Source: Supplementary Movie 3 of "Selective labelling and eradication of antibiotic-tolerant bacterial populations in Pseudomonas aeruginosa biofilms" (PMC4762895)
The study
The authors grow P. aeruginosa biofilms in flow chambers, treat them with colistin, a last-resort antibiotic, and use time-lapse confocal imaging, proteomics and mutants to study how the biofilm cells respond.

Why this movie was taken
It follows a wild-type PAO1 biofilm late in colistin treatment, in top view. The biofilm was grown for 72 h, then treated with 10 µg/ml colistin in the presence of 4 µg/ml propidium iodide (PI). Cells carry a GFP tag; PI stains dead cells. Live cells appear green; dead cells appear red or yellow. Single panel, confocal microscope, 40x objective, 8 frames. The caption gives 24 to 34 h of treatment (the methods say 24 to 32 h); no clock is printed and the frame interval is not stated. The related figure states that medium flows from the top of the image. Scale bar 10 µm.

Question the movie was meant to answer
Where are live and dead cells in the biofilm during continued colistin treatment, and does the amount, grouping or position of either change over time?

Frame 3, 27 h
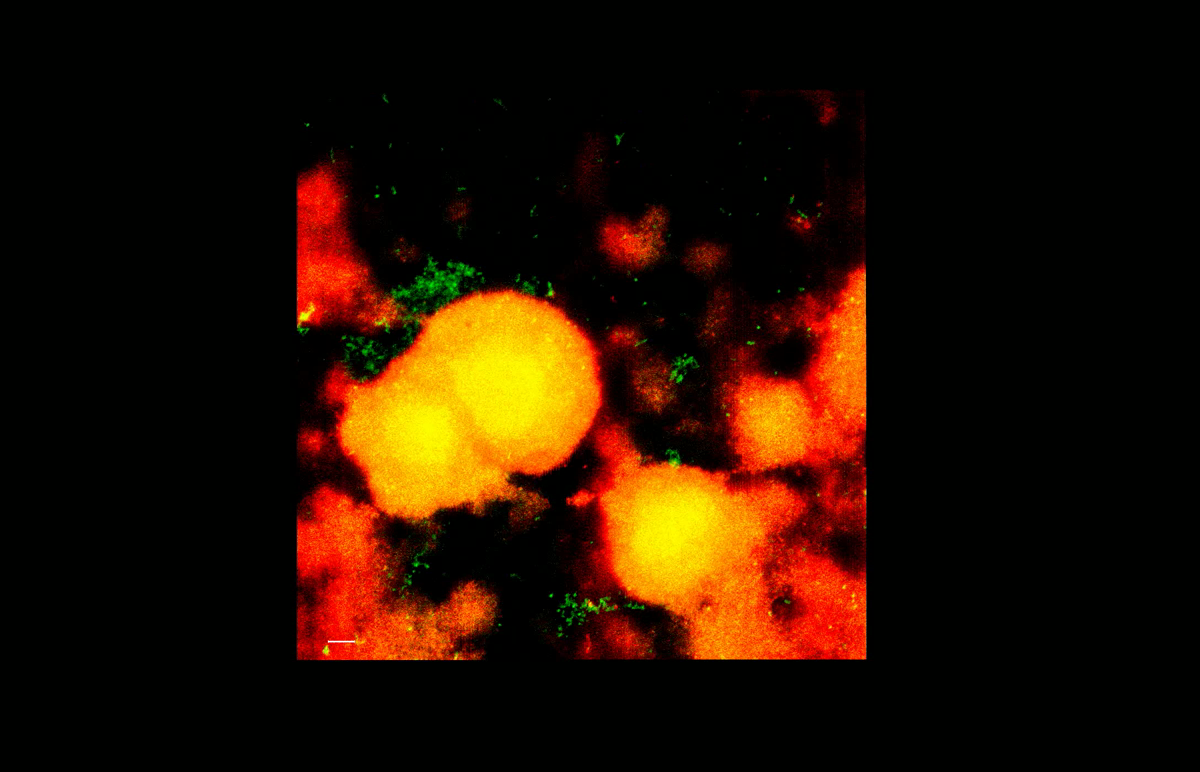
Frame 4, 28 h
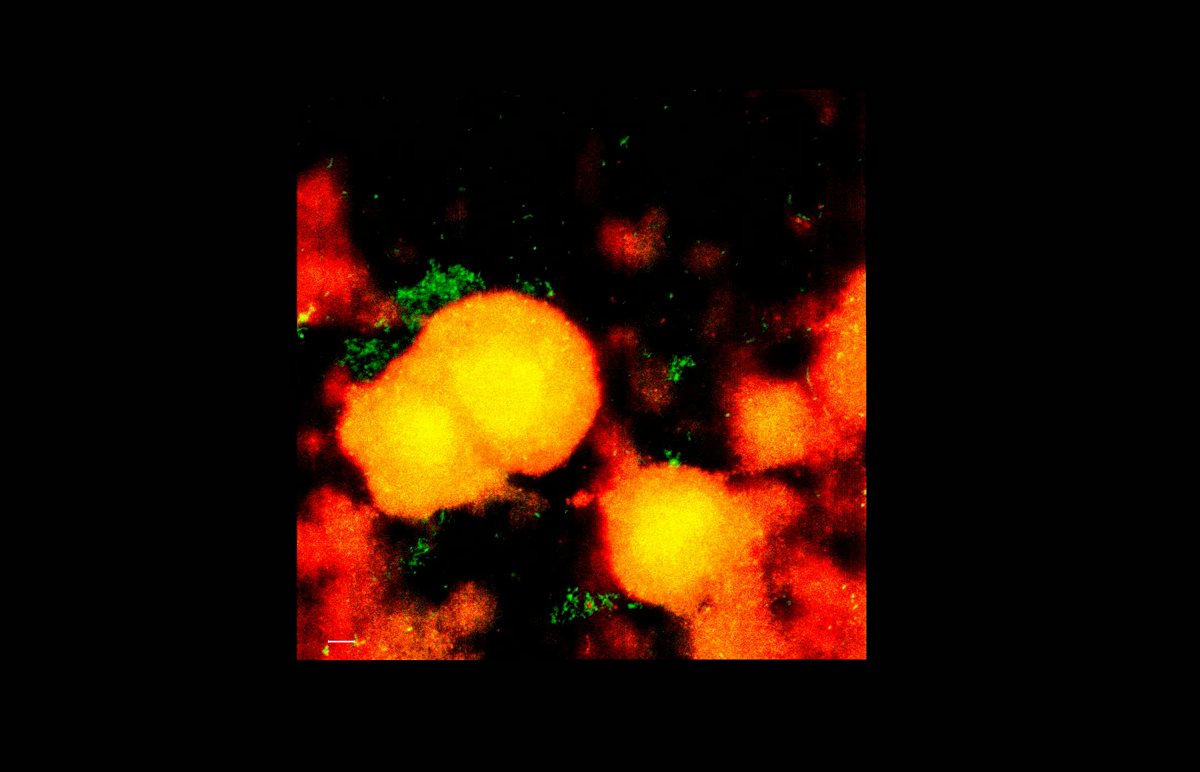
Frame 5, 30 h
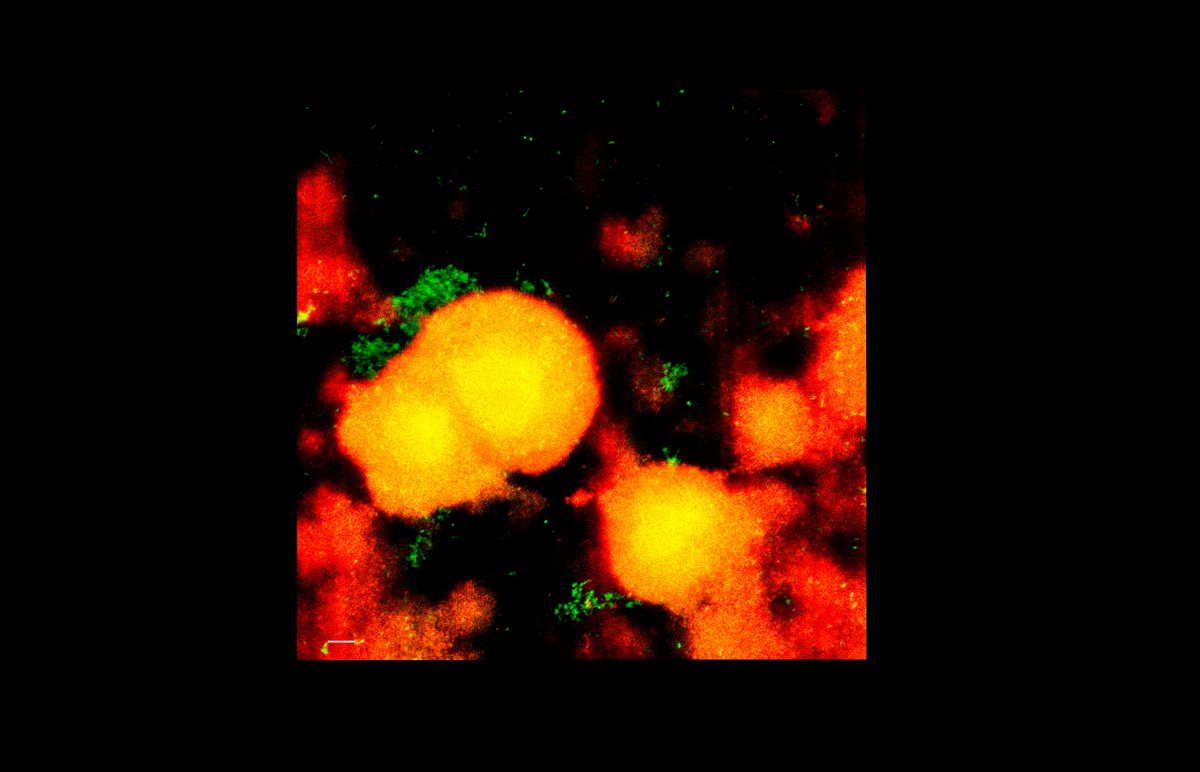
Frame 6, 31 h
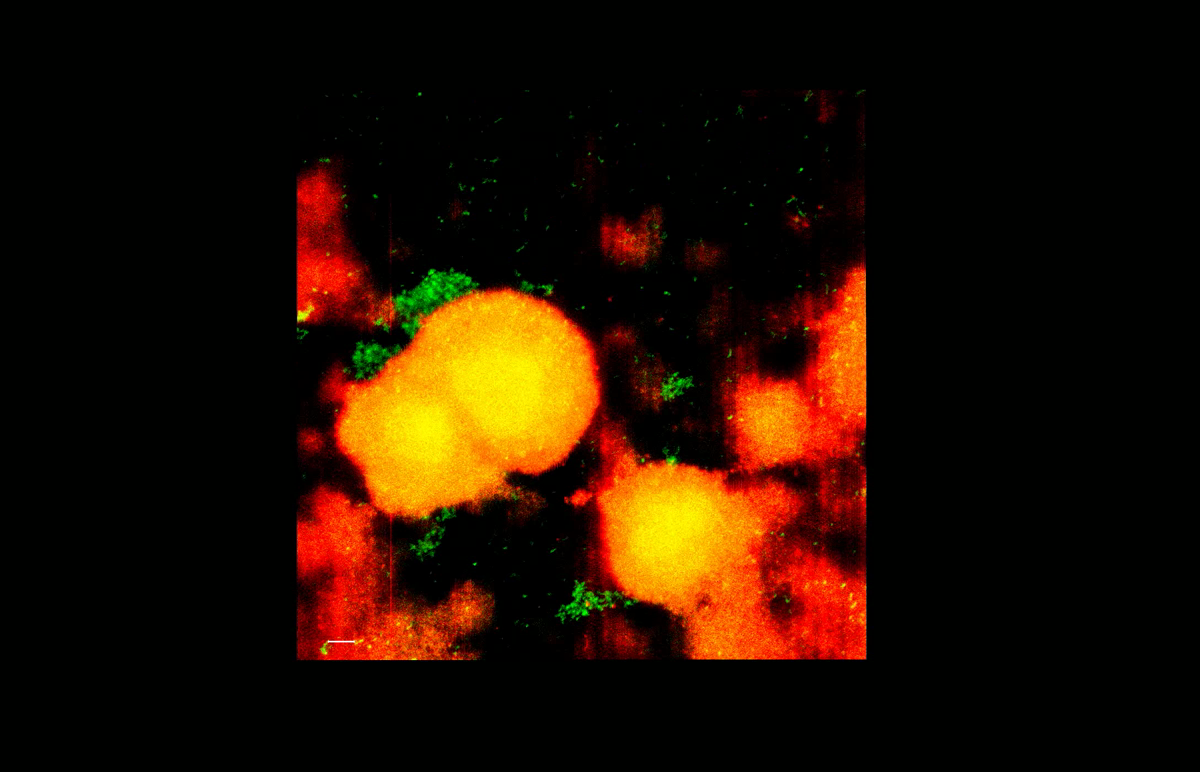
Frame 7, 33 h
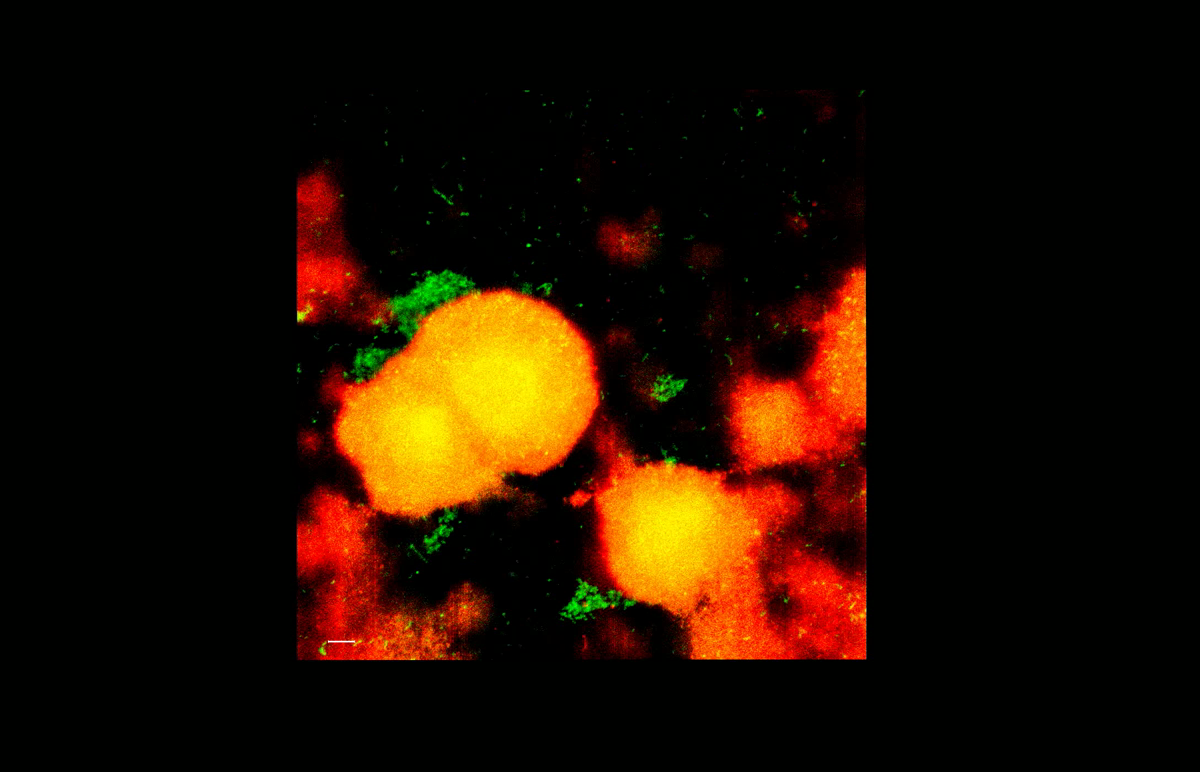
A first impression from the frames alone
A survivor group draws up against the flow until it bridges to the dead microcolony. Seen: a loose string about 20 µm long at 27 h shortens and thickens, while a second small group appears at the microcolony rim. The two then join into a nearly continuous strand touching dead biomass by 34 h, about 12 µm upstream of the first string. Established: the stated medium flow runs the opposite way. Inference: passive drift is a poor explanation. Attraction to the dead biomass, upstream twitching, or gain at the rim with loss at the far end would fit. The lee of a large microcolony may have recirculating flow, which could itself carry cells upstream.

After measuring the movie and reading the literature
Surviving bacteria move upstream to join beside dead colony
In one filmed biofilm under colistin, one small group of surviving bacteria behind a large dead colony shifts about 10 µm upstream and merges with a second group at its edge, a movement the source paper already tracked and reported.

The observation holds, for one event in one field; the wider reading is weaker. Three tests that would settle the cause cannot be run here: local flow, minute-scale cell tracking, and filmed pilus mutants. A fourth, on direction, came out against attraction to dead biomass.

Most of this biofilm is dead by 24 h of colistin. Behind the largest dead microcolony a loose line of live cells at 27 h becomes a compact group, a second group appears at the rim, and both form a nearly continuous strand by 34 h. The live centroid moves about 10 µm upstream and 9 µm sideways, against about 1 µm of drift. The far end empties while rim and bridge fill. A shifted copy of the group matches the next frame better than an unshifted one in 5 of 5 intervals, so travel is favoured over growth alone, though area also rises 3.7-fold. Upstream travel is mostly over by 31 h. Fading red does not reveal hidden cells: 0-3% of newly green pixels were already green. The strand as a whole does not shorten.

Is it drawn to dead biomass? Of 5 clumps, 4 get nearer and 1 does not. For the lee string, 64-86% of all directions would have done as well, because dead mass lies on several sides. What can be said is that it nears the main microcolony, from 17.4 to 9.7 µm. Flow is not excluded either. The upper clumps go the way flow would push them; only 2 of 5 clumps go upstream. The reported slow flow (0.2 mm/s; Reynolds number 0.02 at that velocity) makes a strong wake eddy unlikely, by established knowledge, but nobody measured it.

There is no independent repeat. Movies 1 and 2 end at 20 h; Movie 4 is the same field, and its lee green falls at the end, perhaps hidden by the saturated microcolony, which is inference.

The source paper has the main point. Its text says aggregates moved towards dead microcolonies, unrelated to flow direction, and Figure 1c draws arrows for this very group up and right to the rim. It tests ΔpilA as an endpoint and proposes iron as the reason, with a chelator test. The nearest later paper opened shows pili-based chemotaxis towards antibiotics in imposed gradients.

Group travel with some growth is the best account, about 60%; motor and cue are untested in this movie. What remains new is only that two groups join into a strand, and that is a single case. Interest is low.

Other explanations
Growth near the rim with loss at the far end: about 20%. For: area rises 3.7-fold in 7 h; correlations are only 0.63-0.87. Against: a shift beats no shift in 5 of 5 intervals, but single cells are not followed. Flow, including backflow in the lee: about 10%. For: the clumps above and left of the microcolony move downstream onto it, as flow alone could do, so they do not speak against flow; only the 2 upstream movers (lee 10 µm, lower right 2.5 µm) need backflow. Against: the paper gives 0.2 mm/s and, for the proteomics set-up at the same velocity, Reynolds number 0.02; at this value a strong wake eddy is not expected (established knowledge), but weak corner flow is untested. Pull by shrinking or clearing dead matrix: about 6%. For: dim dead material at the far end fades (red 64 to 0) and the early string lies along its edge. Against: sideways advance continues on nearly black background. Display artefact: about 2%; drift and unmasking checked, image perspective not calibrated. Flow-directed upstream bias: about 2%; 3 of 5 clumps go downstream.

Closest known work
PMC4762895 (source, opened): nearest; same group, same movie, same direction, same flow argument. Left over: only the joining of two lee groups into a strand. PMC9734745 (opened, passages): pili-based chemotaxis of P. aeruginosa towards antibiotics, needs pilG; gradients are imposed and perpendicular to flow, and colistin and dead microcolonies do not appear in the passages read. PMC12632253 (opened, searched for upstream and shear): no match. Abstracts only: PMC11371657 (spatial sensing in twitching chemotaxis), PMC4348357 (kin lysis as danger signal), PMC7438516 (necrosignal in swarms), PMC12024867 (pilus-driven upstream migration in Thermus). Upstream twitching of P. aeruginosa is recalled, not found in my searches.

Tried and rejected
Drift and unmasking as causes: rejected. General upstream drift: rejected, 2 of 5 clumps go upstream. Attraction of this string to dead biomass in general: not supported by the rotation test. My earlier argument that convergence of clumps on the exposed side rules out flow: withdrawn, since flow would push those clumps the same way. My earlier statement that the group stays cohesive against backflow: withdrawn as not tested. Shift search at 16 px hit its limit in one lee interval; rerun at 35 px. A check gave no output.

